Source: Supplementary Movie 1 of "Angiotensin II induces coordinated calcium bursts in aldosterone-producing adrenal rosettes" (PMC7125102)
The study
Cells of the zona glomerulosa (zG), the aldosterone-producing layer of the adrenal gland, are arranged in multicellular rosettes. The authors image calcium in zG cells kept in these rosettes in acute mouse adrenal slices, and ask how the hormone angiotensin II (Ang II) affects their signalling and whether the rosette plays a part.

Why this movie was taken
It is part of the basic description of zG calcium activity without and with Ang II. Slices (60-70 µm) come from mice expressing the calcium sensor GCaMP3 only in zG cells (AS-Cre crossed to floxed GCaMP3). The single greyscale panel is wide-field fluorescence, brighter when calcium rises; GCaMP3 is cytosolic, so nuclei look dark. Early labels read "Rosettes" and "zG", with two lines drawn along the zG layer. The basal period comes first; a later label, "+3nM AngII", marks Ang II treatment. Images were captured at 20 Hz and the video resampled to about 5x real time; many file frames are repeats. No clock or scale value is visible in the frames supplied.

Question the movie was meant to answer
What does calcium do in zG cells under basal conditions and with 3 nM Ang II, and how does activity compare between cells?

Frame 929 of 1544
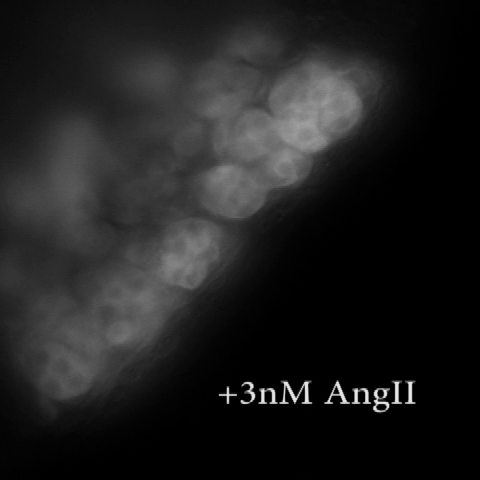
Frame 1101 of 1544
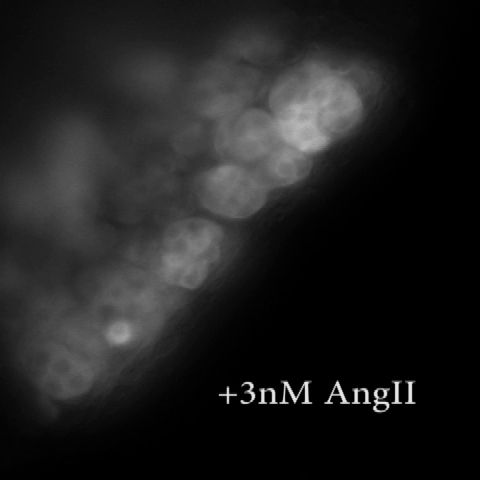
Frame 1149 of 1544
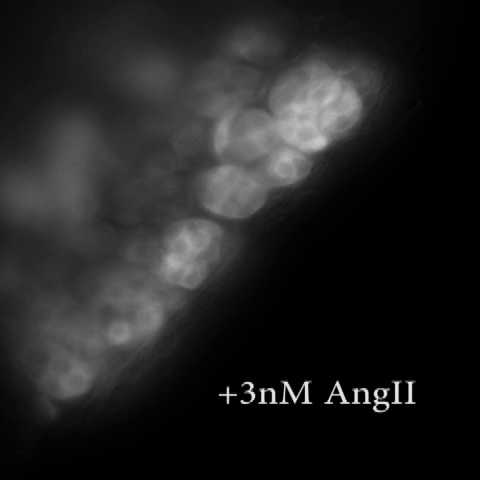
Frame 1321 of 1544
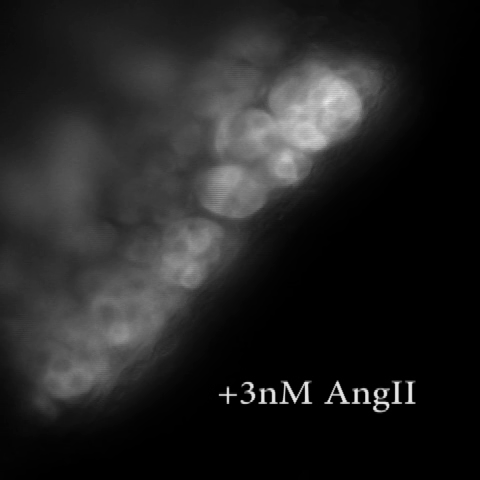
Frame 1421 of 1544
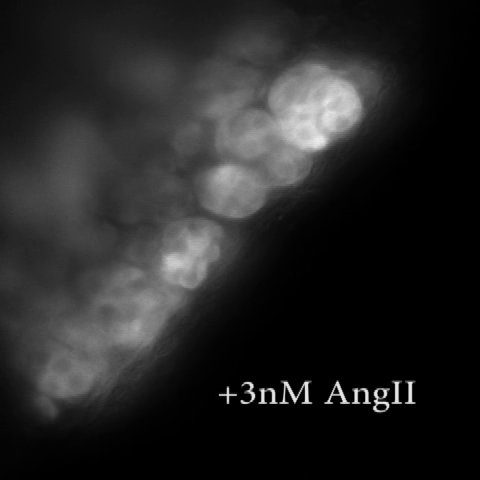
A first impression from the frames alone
One cell passes through spiking, a long plateau, a last broad spike and decline. Seen and noted: the cell is bright at 802 and 880, dim at 929 and bright again at 1101, so it spikes and recovers well before the layer responds. After general recruitment it holds a raised level for about 100 frames, then drops, fires one broad spike and falls. Inference: stronger drive may move an already excitable cell from bursting into sustained depolarisation with poor recovery, or slow its calcium clearance. The same Ang II exposure would then turn silent cells on and push an active cell past its oscillating range. Damage or slow sensor kinetics are alternatives.

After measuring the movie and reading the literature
Spiking adrenal cell holds high calcium, then resumes
In one hormone-treated adrenal cell, about a dozen separate calcium spikes gave way once to a held level about half as high as a spike, which sank back to baseline before smaller spikes began again, so the cell was interrupted rather than exhausted.

This rests on one event in one cell, 1 of 14 plotted sites, with no second movie, voltage or drug test. The event is well measured; its cause is not tested.

The cell, near the capsule, starts spiking long before its neighbours. It fires 12 separate spikes from about frame 787, continuing while the layer switches on at roughly 1100-1140. At 1210 it fires a fast upstroke, but calcium does not fall back as before. It settles at about half of early spike height, holds with small ripples to about 1290 and slides to baseline by 1350-1370.

Stray light was the main worry, and about half of the raw elevation is indeed background. The remainder belongs to the cell's footprint: with local background fitted, the plateau is 18-21 units under seven models, against spike peaks of 41-42, while templates moved to neighbouring positions give at most about 3. The neighbour spikes independently meanwhile. A deeper cell with the same footprint cannot be excluded.

The first reader's ending is wrong. The 1378 spike decays as fast as early ones and is not last; five more rises follow, at about a quarter to a half of the early height. Three of the four that were mapped are cleanly cell-shaped. So this is interruption, not exhaustion. The claim that the cell was active before hormone cannot be tested, because nearly everything before frame 757 is a still picture.

The likeliest cause, at a little under even odds, is a transient failure to repolarise. The support is a resemblance by eye: in the paper's supplement, blocking SK channels with apamin gives prolonged raised events with ripples, absent from its three control traces. Against it, four other sites here show slow humps, three before regular spiking, so a slow hormone-evoked rise is a serious rival. Those humps match their cells less well than the target's plateau does, so some may be partly background. Fused small spikes also remain possible, because only every third frame was decoded.

The paper describes stereotyped bursts, and I found no mention of plateaus in control cells. Since it already plots this kind of event under apamin, what is left as new is a single case without a labelled blocker. I expect, but did not test, that a spike raster would log it as a gap between bursts. The next steps are to inspect raw traces for long gaps at raised fluorescence and to record voltage in such cells.

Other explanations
1. Slow agonist-evoked rise (store release or non-voltage-gated influx) summed with spikes (about 28%). For: four other sites have slow humps of 11-18 units at 1120-1215; the match to their own spike image is 0.48-0.65 at onset and 0.22-0.66 at offset, so at least some may include background. The paper cites a large transient then small sustained rise in dispersed cells. Against: the target's rise begins with a fast spike and is later than most. CPA did not alter oscillations, but slow humps were not reported on. 2. Unresolved small fast spikes fusing (about 13%): with a 13-frame half-decay, spikes every 6-10 frames would need to be only 6-11 units to give a mean of 20. Not excluded at every-third-frame sampling. 3. Out-of-focus light or an overlapping cell (about 11%): background contributes about half of the raw rise; against this are the shifted-template controls and spatial match. A deeper cell with this footprint cannot be excluded. 4. Damage, permanently slowed clearance or slow sensor (about 3%): the 1378 spike decays normally and spiking resumes; smaller late spikes could still reflect bleaching, focus or rundown.

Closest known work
Nearest opened: PMC7125102, Supp. Fig 2a: same cell type, hormone and sensor; prolonged raised events with ripples after an upstroke, spikes resuming. Different: SK channels are blocked there; here the label gives Ang II alone. Left as new: one such event in one cell without a labelled blocker. Its Discussion gives the general rule for thalamocortical cells that enough depolarisation stops T-type oscillations. Also opened (keyword passages only): PMC6794291, a depolarising ClC-2 mutation raises basal calcium and causes zG oscillations; PMC12598149, calcium bursts on Ang II or TASK loss; PMC12852535 and PMC11775451, zG spike rate and synchrony. No spike-plateau-spike sequence in the passages read. Abstract openings only: PMC3261773 (pseudo-plateau bursting in pituitary models) and PMC10619505 (Cav1.3 mutant mice). PMC3966877 (zG electrical oscillators) is not in the open collection.

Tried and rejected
NE neighbour light as the plateau (it spikes independently). Background-model artefact (7 models, 5 shifted templates). Irreversible decline, damage or lasting slowed clearance (1378 decay normal, later spikes). Frozen frames during the plateau (after ~757 every adjacent pair differs). Saturation (target-region maximum 194 of 255). Focus shift (settled by ~930). Dropped as untestable: activity before Ang II. Narrowed: all claims about 'active cells' to this one cell. Absolute times not given: file frame rate unknown. The hump comparison used hand-chosen sites and windows, so it shows humps exist, not how common they are.

